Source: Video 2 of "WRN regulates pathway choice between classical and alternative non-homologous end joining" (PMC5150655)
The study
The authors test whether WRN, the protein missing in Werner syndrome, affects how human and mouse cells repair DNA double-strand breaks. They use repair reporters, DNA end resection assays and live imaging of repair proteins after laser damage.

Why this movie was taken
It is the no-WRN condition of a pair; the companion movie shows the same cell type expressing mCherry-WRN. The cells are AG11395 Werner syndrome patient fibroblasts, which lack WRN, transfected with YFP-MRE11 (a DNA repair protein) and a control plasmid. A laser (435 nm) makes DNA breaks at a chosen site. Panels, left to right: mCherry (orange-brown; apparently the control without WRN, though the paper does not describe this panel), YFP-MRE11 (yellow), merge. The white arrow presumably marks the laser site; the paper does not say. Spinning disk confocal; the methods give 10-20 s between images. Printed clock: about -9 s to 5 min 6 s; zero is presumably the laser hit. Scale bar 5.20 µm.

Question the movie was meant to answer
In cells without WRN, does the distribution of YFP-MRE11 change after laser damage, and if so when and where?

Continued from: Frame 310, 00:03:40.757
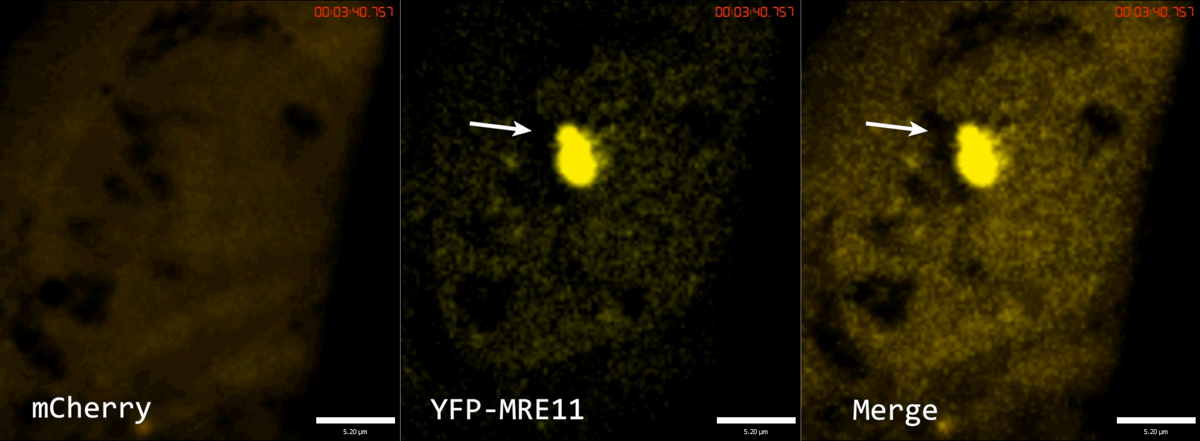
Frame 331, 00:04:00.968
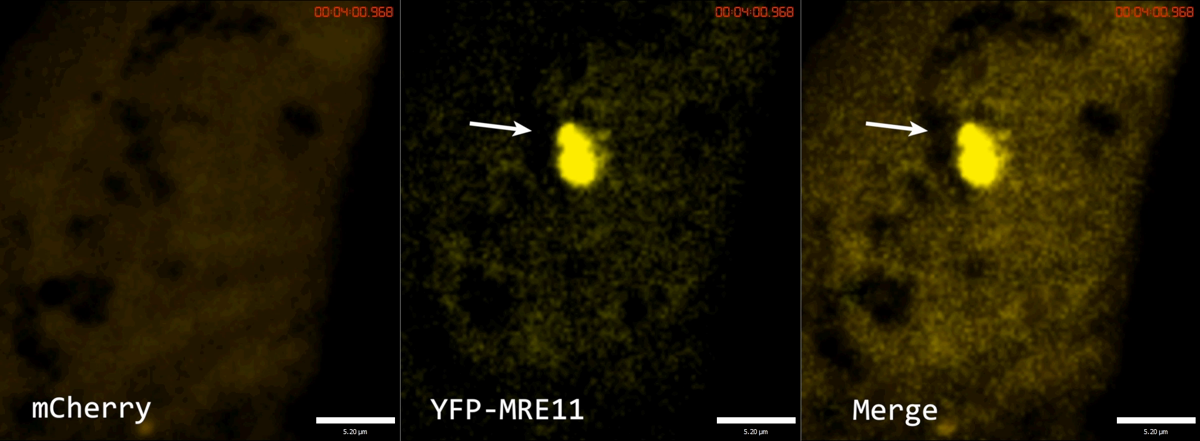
MRE11 is still retained on the same damaged chromatin at about 4 min 1 s, and this cell without WRN shows no net release. The YFP-MRE11 patch keeps its place and size, but its upper lobe is fuller toward the nuclear interior. The inner notch is nearly gone, and a small indentation now shows on the side facing the arrow. Because the constriction shifts between images, two separate bound domains look even less likely than one irregular domain viewed at slightly different focus.

A weak spur of MRE11 again lies beside the upper lobe, close to where one appeared at about 3 min 1 s. Its return to a similar place makes pure noise less likely and could mark a little nearby chromatin that binds MRE11 weakly, but it has not advanced.

Nucleoplasmic MRE11 is dimmer again, with bleaching and capture still not separable. mCherry does not gather at the patch, though its nearby gaps change outline, consistent with focus drift.

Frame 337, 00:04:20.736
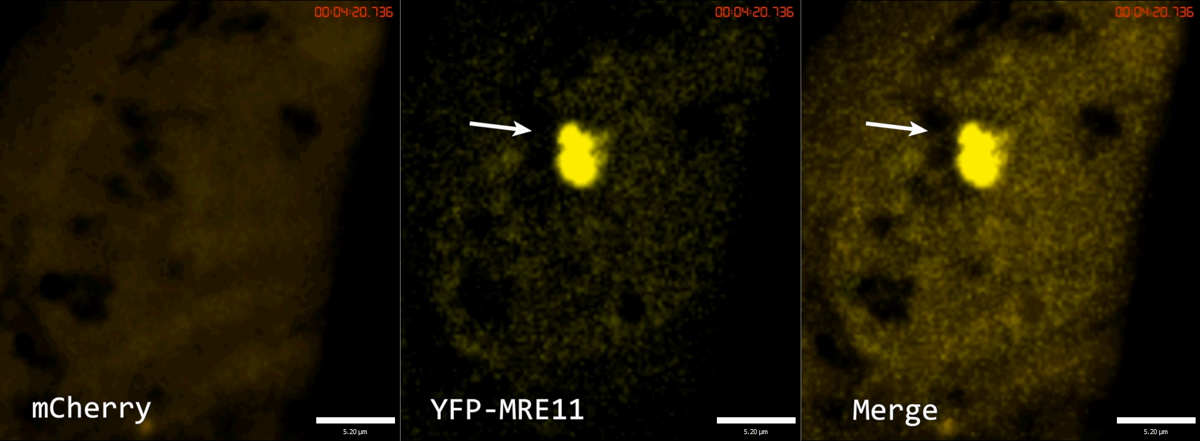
MRE11 is still retained on the same damaged chromatin at about 4 min 21 s, and this cell without WRN shows no clear net release. The YFP-MRE11 patch keeps its place and approximate size. The tip of its upper lobe has narrowed and the part just below it has widened, while the lower lobe is as broad as before, so the shape is fluctuating rather than shrinking.

The weak spur beside the upper lobe persists in this new image and now nearly joins the patch. Noise alone is therefore less likely, and a little nearby chromatin probably binds MRE11 weakly or lies partly out of focus. It still does not extend outward, so spreading along flanking chromatin remains unsupported.

Nucleoplasmic MRE11 and mCherry have not clearly dimmed since 4 min 1 s, so any bleaching or loss of mobile MRE11 is small over these 20 s. The mCherry gaps change outline, and focus drift thus probably contributes to the lobe changes too. mCherry still does not gather at the site.

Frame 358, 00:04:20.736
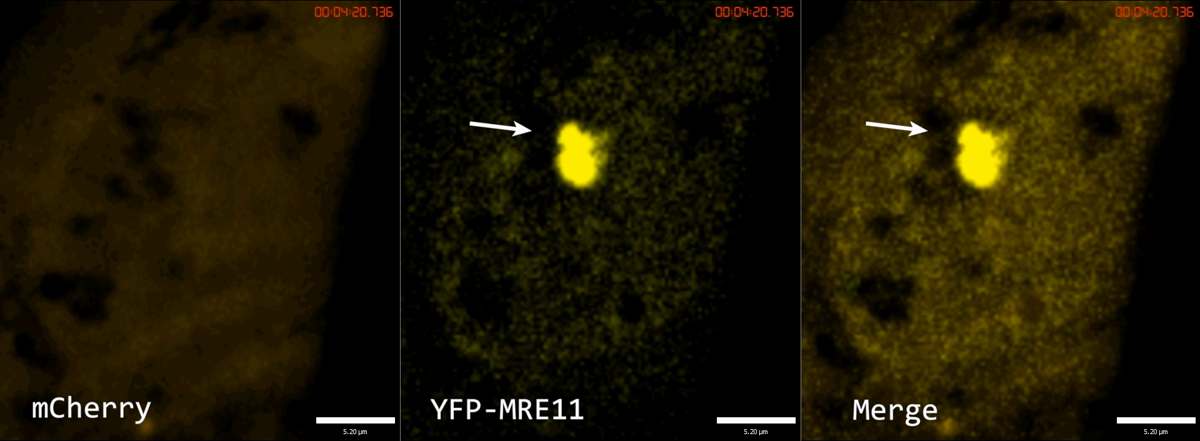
MRE11 at the damage has not visibly changed, because no biological time has passed: the clock still reads 4 min 20.7 s and the YFP-MRE11 grain repeats, so this is the same exposure held on screen. The patch and the weak spur beside its upper lobe are not seen independently again, so they add no support for stable retention or for weak binding on nearby chromatin in this cell without WRN.

The held image does allow a comparison with the early response. The bound domain is now roughly 3.2 by 4.2 µm, against about 2 by 3.6 µm at 41 s. Its visible area has nearly doubled, mostly through widening, yet each edge has moved outward by only about half a micrometre in over three minutes. MRE11 has thus stayed close to the area first occupied. Brightening beyond the display limit could account for much of that gain, so it need not mean spreading along flanking chromatin.

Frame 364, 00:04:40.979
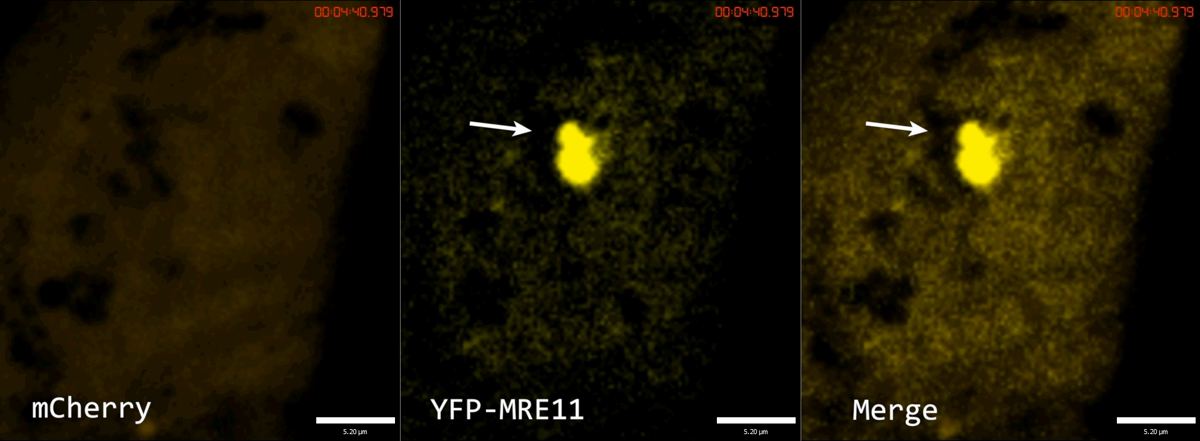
MRE11 is still retained on the same damaged chromatin at about 4 min 41 s, and this cell without WRN shows no clear net release. The YFP-MRE11 patch keeps its place and approximate size, with a small upper lobe and a broader lower one, within its earlier range of shape changes.

The spur beside the upper lobe has drawn back to a diffuse fringe, and a small MRE11-poor gap now lies next to it. My suggestion that nearby chromatin there probably binds MRE11 weakly is therefore less secure: any such binding is brief, or that material moves in and out of focus. Either way, MRE11 has not spread steadily along flanking chromatin.

Nucleoplasmic MRE11 is dimmer and patchier, and the nuclear outline is harder to follow. The mCherry gaps again change outline, so focus drift or cell movement probably adds to bleaching, and depletion by capture remains unproven. mCherry still does not gather at the site.

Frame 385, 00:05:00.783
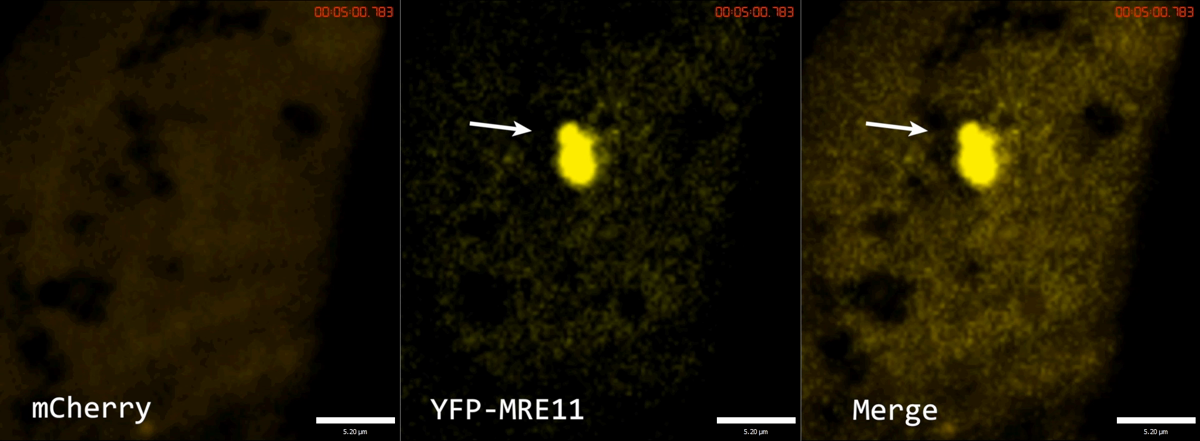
MRE11 is still retained on the damaged chromatin five minutes after the presumed hit, so in this cell without WRN neither its arrival nor its retention over this period requires WRN. The YFP-MRE11 patch keeps its place and length. Its lower lobe is slightly narrower and the inner notch shallower, but these changes are within the earlier fluctuations, so I would not call this the start of release. Slight bleaching or focus drift could also trim the edge.

The fringe facing the nuclear interior is smaller and lies closer to the patch, again giving no sign of MRE11 spreading along flanking chromatin. Nucleoplasmic MRE11 is dimmer, with bleaching still not separable from capture. mCherry does not gather at the site.

Sustained binding does not show how far the broken ends are resected. WRN could still alter the amount of MRE11 or what it does there, which calls for the WRN-expressing companion and resection assays.

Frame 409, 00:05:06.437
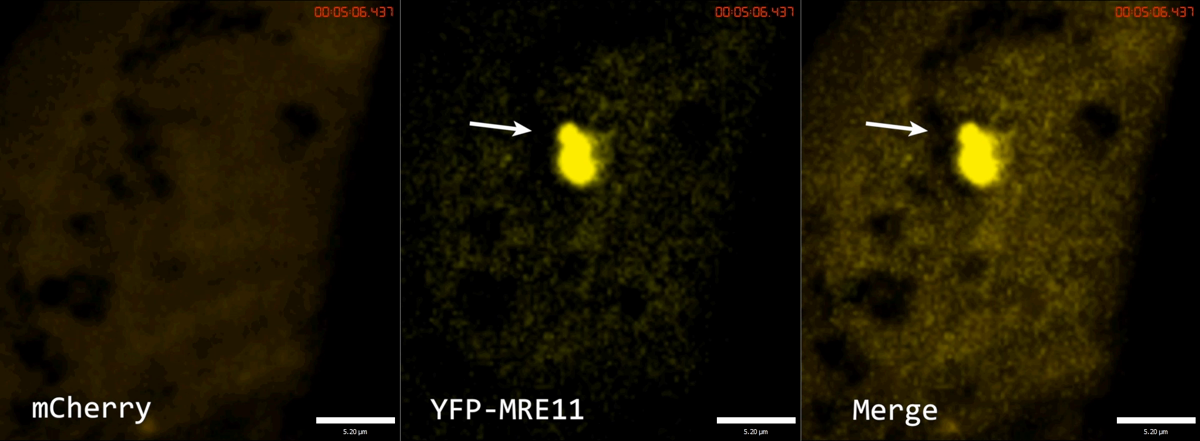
MRE11 is still retained on the same damaged chromatin at about 5 min 6 s, the last clock time in the background, and this cell without WRN shows no clear net release. The YFP-MRE11 patch keeps its place, length and area; its lower lobe reaches about 0.2 µm farther toward the nuclear interior, and the weak fringe there is slightly broader again.

These changes arose in under 6 s and are smaller than those usually seen between images about 20 s apart. Noise, focus jitter or quick local chromatin movement can therefore explain only part of the earlier changes in the lobes; the rest built up more slowly, as chromatin movement or focus drift would.

Since 21 s the patch has shifted by about 0.7 µm, and the nearest gaps in mCherry have shifted the same way by a similar amount. The damaged chromatin thus moves with its surroundings, or with the stage, rather than travelling through the nucleus.

Overall, MRE11 probably began to arrive at clock zero, was clear by about 21 s and stayed largely confined for five minutes without WRN. mCherry never gathered there, so an inert protein does not collect at the site; whether other repair proteins do was not imaged. Release after this time remains untested.

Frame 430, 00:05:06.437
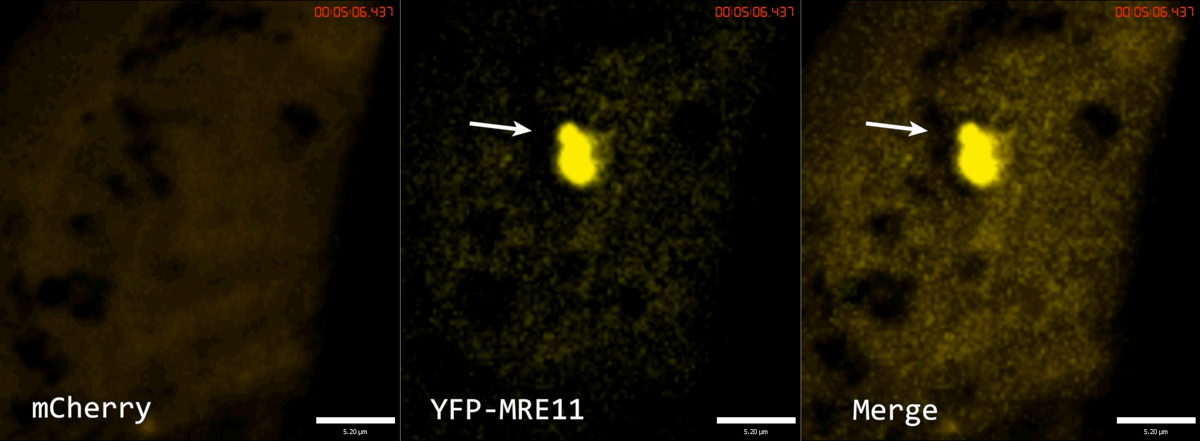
MRE11 at the damage has not visibly changed, because no biological time has passed: the clock still reads 5 min 6.4 s and the YFP-MRE11 grain repeats across the nucleus, so this is the same exposure held on screen. It does not extend the period over which MRE11 is known to stay bound in this cell without WRN, and the patch shape and inner fringe are not confirmed by reappearing.

The control has a limit: mCherry rules out a general pooling of inert protein, but no YFP-only cell is shown, so the binding is attributed to MRE11 from what is known of it. The evidence remains that MRE11 can reach and stay at laser damage without WRN, in one cell; whether WRN changes its amount, timing or activity there is not answered by this movie.

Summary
MRE11, normally working with RAD50 and NBS1, binds broken DNA ends and helps start signalling and end resection. In this Werner syndrome fibroblast nucleus, YFP-MRE11 is spread through the nucleoplasm at -9 s. At clock zero a faint band, about 1.7 times its earlier brightness, has probably begun to form just inside the arrow tip. By about 21 s it is a compact patch, and by 41 s to 1 min the patch brightens strongly with little change in length, as expected if the irradiated chromatin captures mobile complexes. From then to 5 min 6 s, MRE11 stays on the same domain, which moves about 0.7 µm together with neighbouring structures. The patch widens from roughly 2 by 3.6 µm at 41 s to about 3 by 4.2 µm, mostly by 2 to 3 min, with fluctuating lobes and an inner fringe but no steady advance. Display saturation hides its true intensity, so continued loading, balance and slow loss cannot be separated. Nucleoplasmic MRE11 holds steady from clock zero to about 1 min 41 s, then falls by nearly half. mCherry never gathers at the patch.

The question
Yes: without WRN, YFP-MRE11 changes from a diffuse nuclear distribution to one strong local accumulation near the marked site. It is absent at -9 s, probably beginning at clock zero, clear at about 21 s, much brighter by 1 min, and still present at 5 min 6 s. The clock-zero image probably just follows the hit, since companion cells expressing WRN already show the irradiated stripe in theirs. The movie answers where clearly for this cell, and when to within its sampling. It answers amount and late kinetics only partly, because the patch saturates. MRE11 also arrives by clock zero to 21 s in the one patient cell with WRN in the companion movie, so arrival time is not obviously different, but differing expression and saturation prevent a comparison of amount. The authors' later paper says WRN lowers MRE11 recruitment in favour of classical end joining (PMC8590104); this movie alone cannot show that, nor whether ends are resected.

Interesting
1. The MRE11 patch stays confined, with a sharp edge beside a region poor in both MRE11 and mCherry, and a weak fringe toward the nuclear interior. Available chromatin may limit binding, or the fringe may be blur. Confidence is high for confinement, low for the cause. Unsaturated z-stacks with labelled histone and γH2AX would test it.

2. Nucleoplasmic MRE11 fades while the patch persists, but only after the fastest loading is over, and nuclear mCherry falls too, by about a quarter. Bleaching and focus drift therefore explain the fading better than depletion by capture, though some depletion is not excluded. Exchange may replenish bleached complexes at the patch. Confidence is moderate for the timing, low for exchange. Undamaged cells imaged identically and photobleaching recovery at the patch would separate these.

3. One MRE11-poor area, near the nuclear end far from the arrow, contains as much mCherry as the nucleoplasm, whereas most others exclude both proteins as deeply as cytoplasmic gaps do. The first is probably a nucleolus, or a cytoplasmic invagination; the others are probably vesicles or droplets indenting or overlying the nucleus. The difference is certain, the identities are not. Nucleolar, lamin and membrane markers in z-stacks would identify them.

